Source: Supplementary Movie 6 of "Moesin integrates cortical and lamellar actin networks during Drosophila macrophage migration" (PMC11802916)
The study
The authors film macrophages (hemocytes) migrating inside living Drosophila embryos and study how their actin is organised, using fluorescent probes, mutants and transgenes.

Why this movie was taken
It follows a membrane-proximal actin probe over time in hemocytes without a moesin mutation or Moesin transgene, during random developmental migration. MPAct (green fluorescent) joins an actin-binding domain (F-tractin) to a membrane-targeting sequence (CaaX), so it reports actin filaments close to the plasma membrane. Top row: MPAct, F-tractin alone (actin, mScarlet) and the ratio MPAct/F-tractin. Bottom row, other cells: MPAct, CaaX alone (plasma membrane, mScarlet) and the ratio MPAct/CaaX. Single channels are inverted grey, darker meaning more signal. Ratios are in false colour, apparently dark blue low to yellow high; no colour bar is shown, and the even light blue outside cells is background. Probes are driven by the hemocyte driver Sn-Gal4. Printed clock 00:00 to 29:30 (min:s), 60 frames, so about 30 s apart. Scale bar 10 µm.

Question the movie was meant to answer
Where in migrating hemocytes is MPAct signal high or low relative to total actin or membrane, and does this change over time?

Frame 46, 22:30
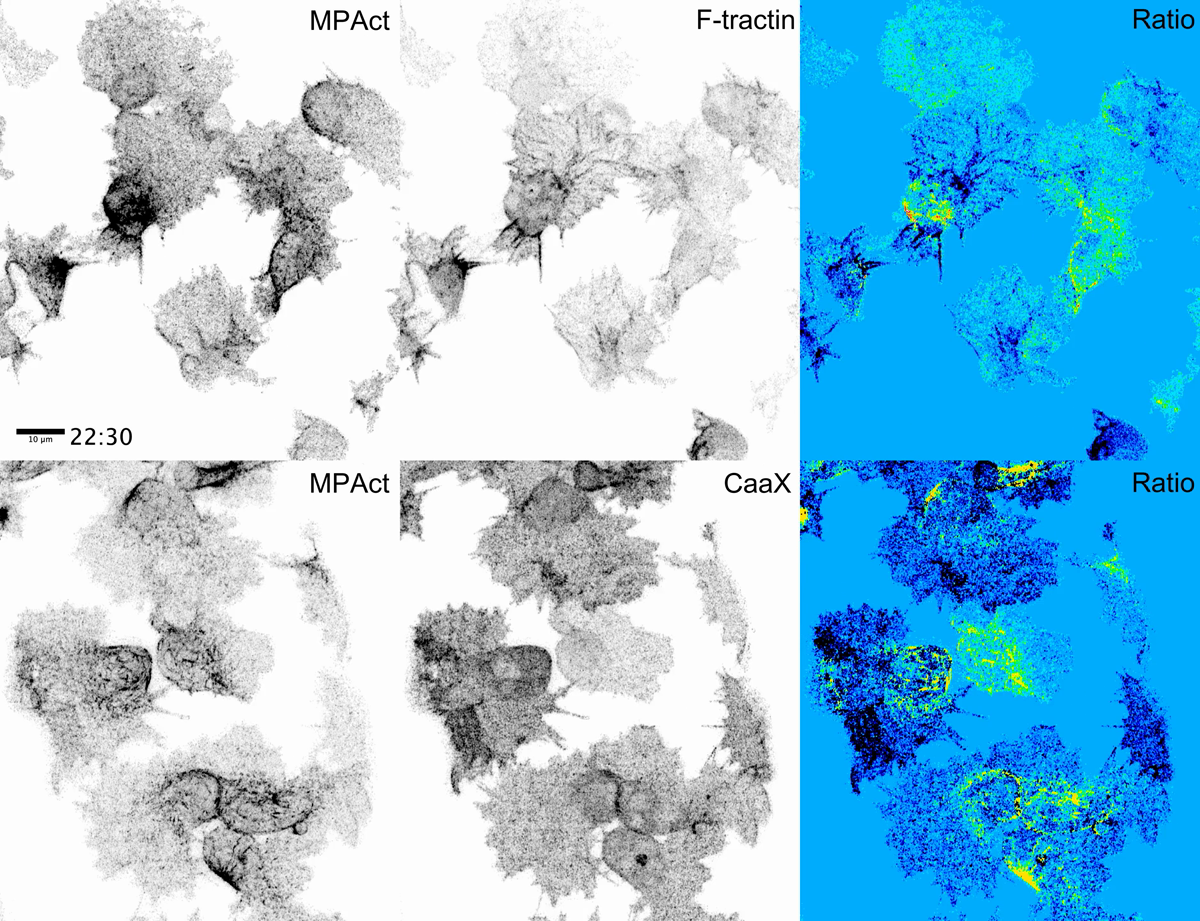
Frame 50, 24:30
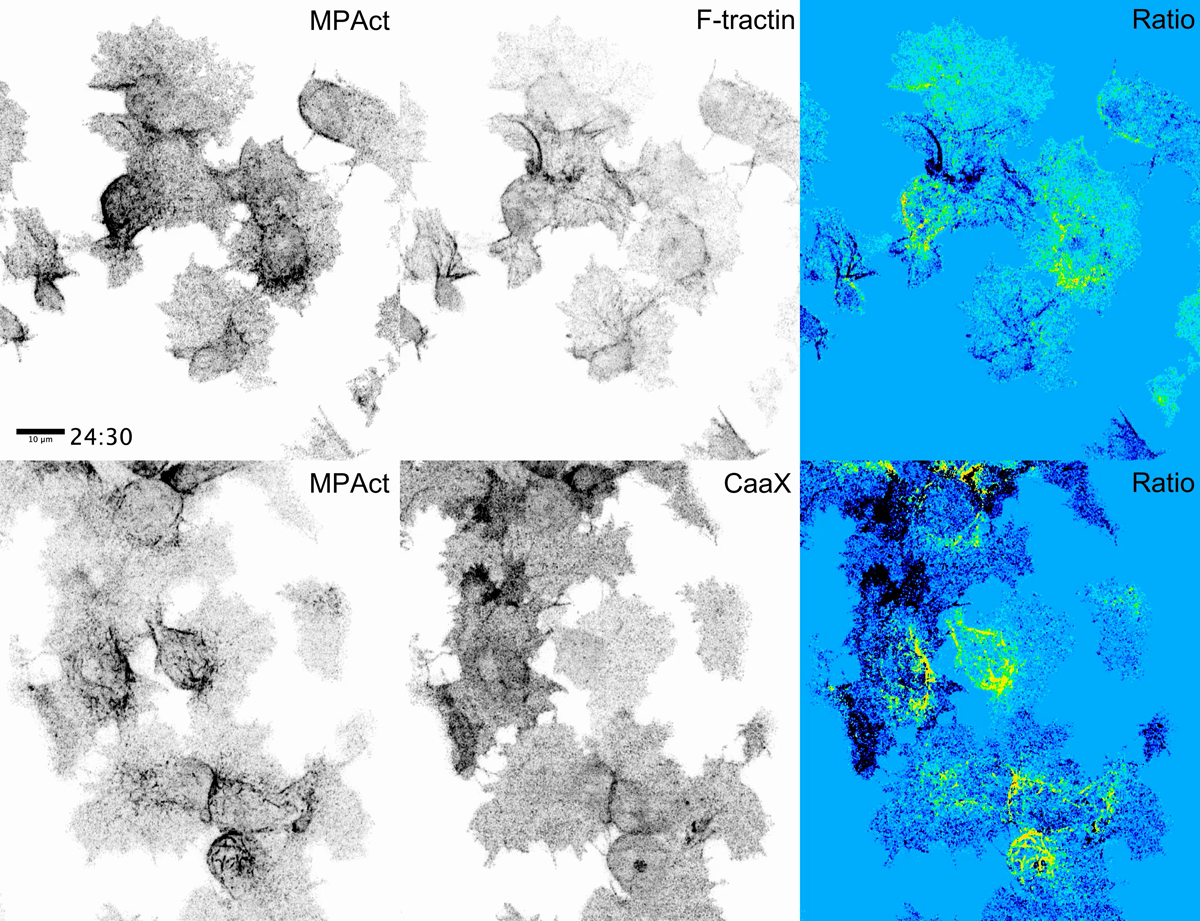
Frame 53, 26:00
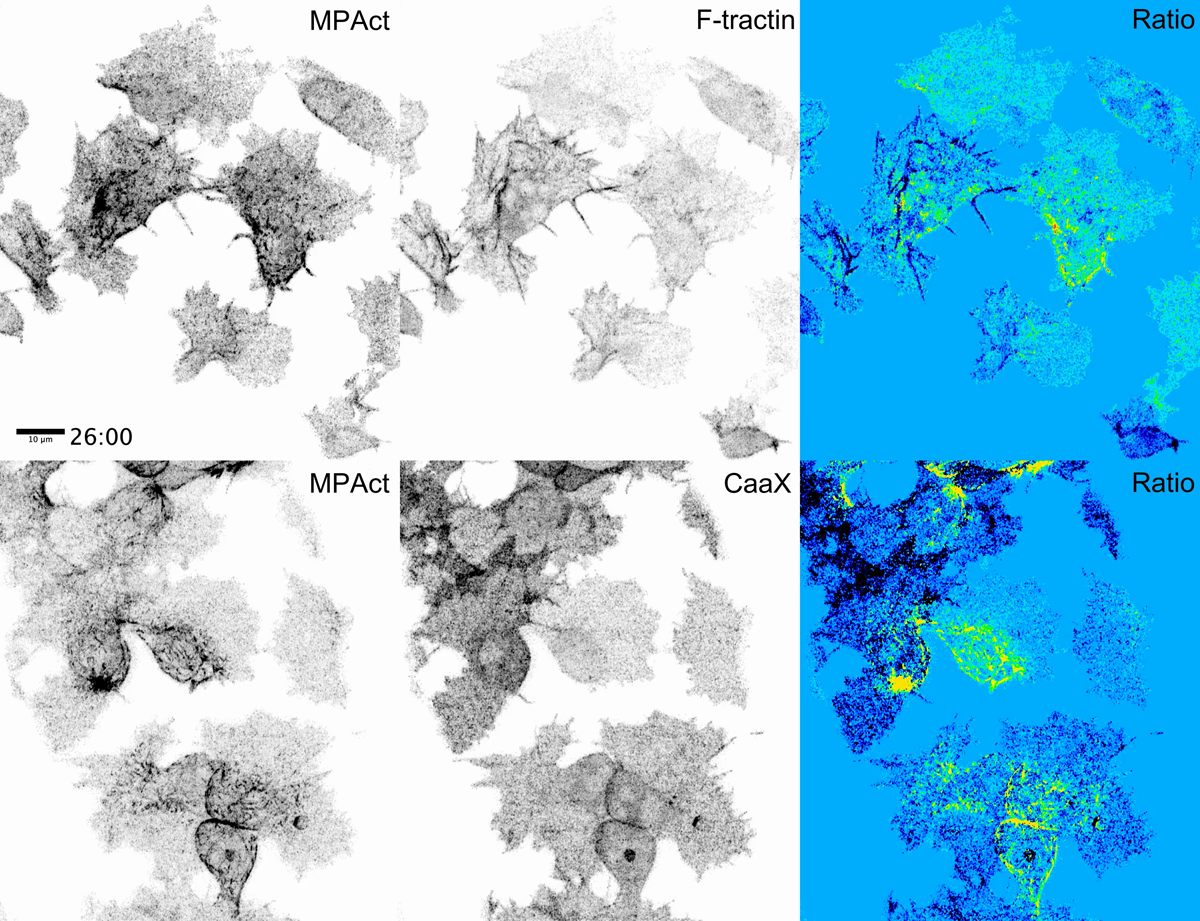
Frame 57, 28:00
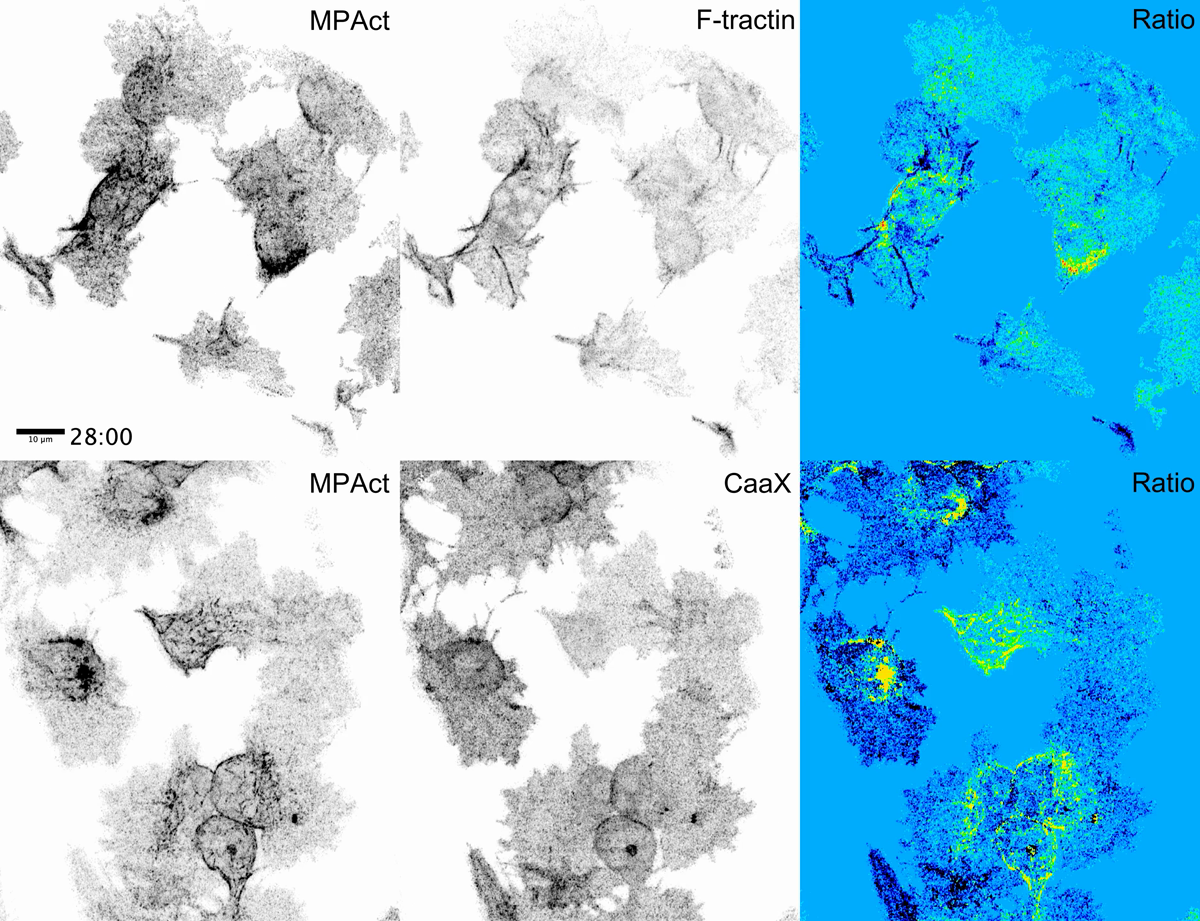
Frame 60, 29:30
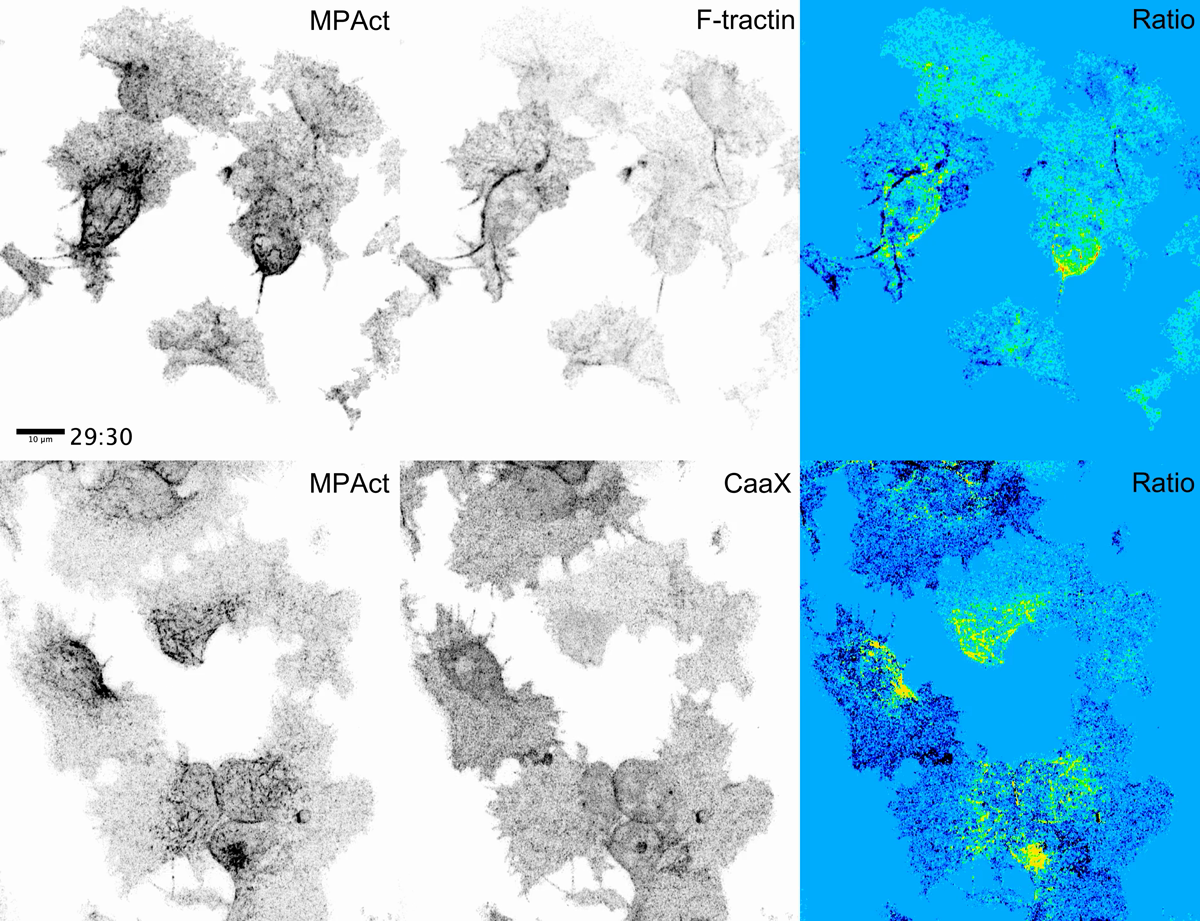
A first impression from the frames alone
Condensation pulses may follow a repeated order across neighbouring hemocytes. Seen in frames: MPAct collapses to a focus in the uppermost cell at about 23:00, in the CaaX-bright cell at 23:30 and in the lowest cell at 24:00. The first two fire again in the same order at about 25:30 and 26:00. The uppermost fires at 27:00, the CaaX-bright focus takes up a new flank position by 28:00, and the lowest fires at 29:30. The notes call these pulses unsynchronised, but the uppermost cell leads each time by one or two frames. Established knowledge: colliding hemocytes mechanically couple their lamellar actin. Inference: a contractile pulse in one cell might pull on a shared contact and trigger the next cell's cortex. With so few events, chance is a strong alternative. The CaaX-bright cell's focus also persists between 26:00 and 28:00, so its last onset is ambiguous.

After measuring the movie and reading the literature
Macrophage actin pulses: three-cell firing order not supported
Fly macrophages do show brief concentrations of membrane-linked actin on their bodies, but a repeated firing order across three neighbours fails in this one movie: the lowest cell breaks it, and the lag between the other two is borderline against cells from another embryo and does not depend on firm contact.

Tests that would decide coupling, namely cutting the shared contact, faster imaging and many touching and non-touching pairs, cannot be run on this movie. It offers one relevant pair.

Macrophages here intermittently gather membrane-linked actin into a dense spot on the cell body. The first reader proposed that pulses run from the uppermost cell (U) to the CaaX-bright cell (B) to the lowest cell (L).

The pulses are real: U at frames 47, 52 and 55, B at 48 and 53, L at 49 and 60. The file has exact repeated frames, but none in the lower row in this window.

The three-cell order is not supported. By peak time it appears in one of three sequences. In that one L already has a dense rim before U fires, and in the next L does not fire. B-to-L lag correlation is negative in nine of nine analysis settings. B's third event is a persisting focus that changes flank, not an onset.

What remains is two clear one-frame lags from U to B, at 30 s per frame. This is borderline. U leads B in every setting (0.48-0.71), the reverse is negative, and frames 31-43 also give 0.41-0.69. In that direction only 16 of 252 windows pairing U with cells of another embryo do as well, and a narrow test gives p=0.03 before correction for choosing the window and pair. Against it, the lag falls to 0.00-0.36 over frames 31-60. One cell in another embryo follows U at 0.66-0.75, though the second does not. Either-direction windows match 11% of the time, three of 15 circular shifts exceed the value, and nine of 29 shifted onset trains match as often.

Contact does not explain the lag. Lamellae overlap broadly only at 49-54, slightly at 47, and are apart by at least 21 pixels at 57, so one of three pairs falls in firm contact.

The source describes the signal as pulsatile, and the MPAct panels in Figs 1, 2 and 4 give no timing. The nearest work opened shows synchronous lamellar actin coupling in colliding hemocytes (PMC4398973). Movie 10 shows no evident relay by eye, unquantified.

Seen: the foci and their times. Inferred: cell-autonomous pulses with largely coincidental order, about 77%. Untested: independence, contact coupling, and whether B responds to its own collision. No wider claim than these cells is made.

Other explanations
1. Contact-dependent mechanical relay U to B (about 8%). For: consistent U-first lag; colliding hemocytes couple lamellar actin; 52->53 falls in broad contact. Against: 1 of 3 pairs in firm contact; whole-record lag 0.00-0.36; L does not join.
2. B responding to its own collision and release (contact inhibition), about 9%: lamellae meet at 48-49 and part at 55-57, near B's changes. One cell; cannot be separated.
3. Shared input (twitch, focus or display change), about 6%. For: events cluster late. Against: R, M1 and M2 do not follow U (0.09, 0.22, 0.02) and body CaaX does not jump with foci.
4. Duplicate frames making false lags: excluded in this window.

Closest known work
Nearest: PMC4398973 (opened at passages): same cells; colliding hemocytes synchronously reorganise lamellar actin and tension through an inter-cellular actin clutch. Different: simultaneous, contact-dependent, lamellar; not a lagged body-cortex pulse. What would be new, a lagged relay between cortices, is not shown here.
PMC4445457 (opened at passages): in fly ventral furrow, neighbouring pulses are enriched around ratcheted pulses against randomised data; epithelium, not migrating cells.
PMC11802916 (source): pulses noted, no order.
PMC9000090 (not opened; abstract): model of pulsatile contraction in an excitable cortex.

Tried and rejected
- Duplicate frames as the cause: present in the file, not in the lower row in this window.
- Mask connectivity of U, B and L: uninformative because cells join through others; replaced by column gaps, whose counts at 46-48 and 55-56 include some U-R contact and are upper bounds.
- First U trace (38 px radius): contaminated by the cell above at 48-50; redone at 27 px.
- L's constant CaaX-bright vesicle also shows in MPAct; separated from foci by eye.
- L with R, M1 or M2 gives 0.54-0.65, possibly shared edges or trends; not taken as coupling.
- My first reading that the U-B lag is plainly no better than chance was too strong: the directional, nine-setting test is borderline.

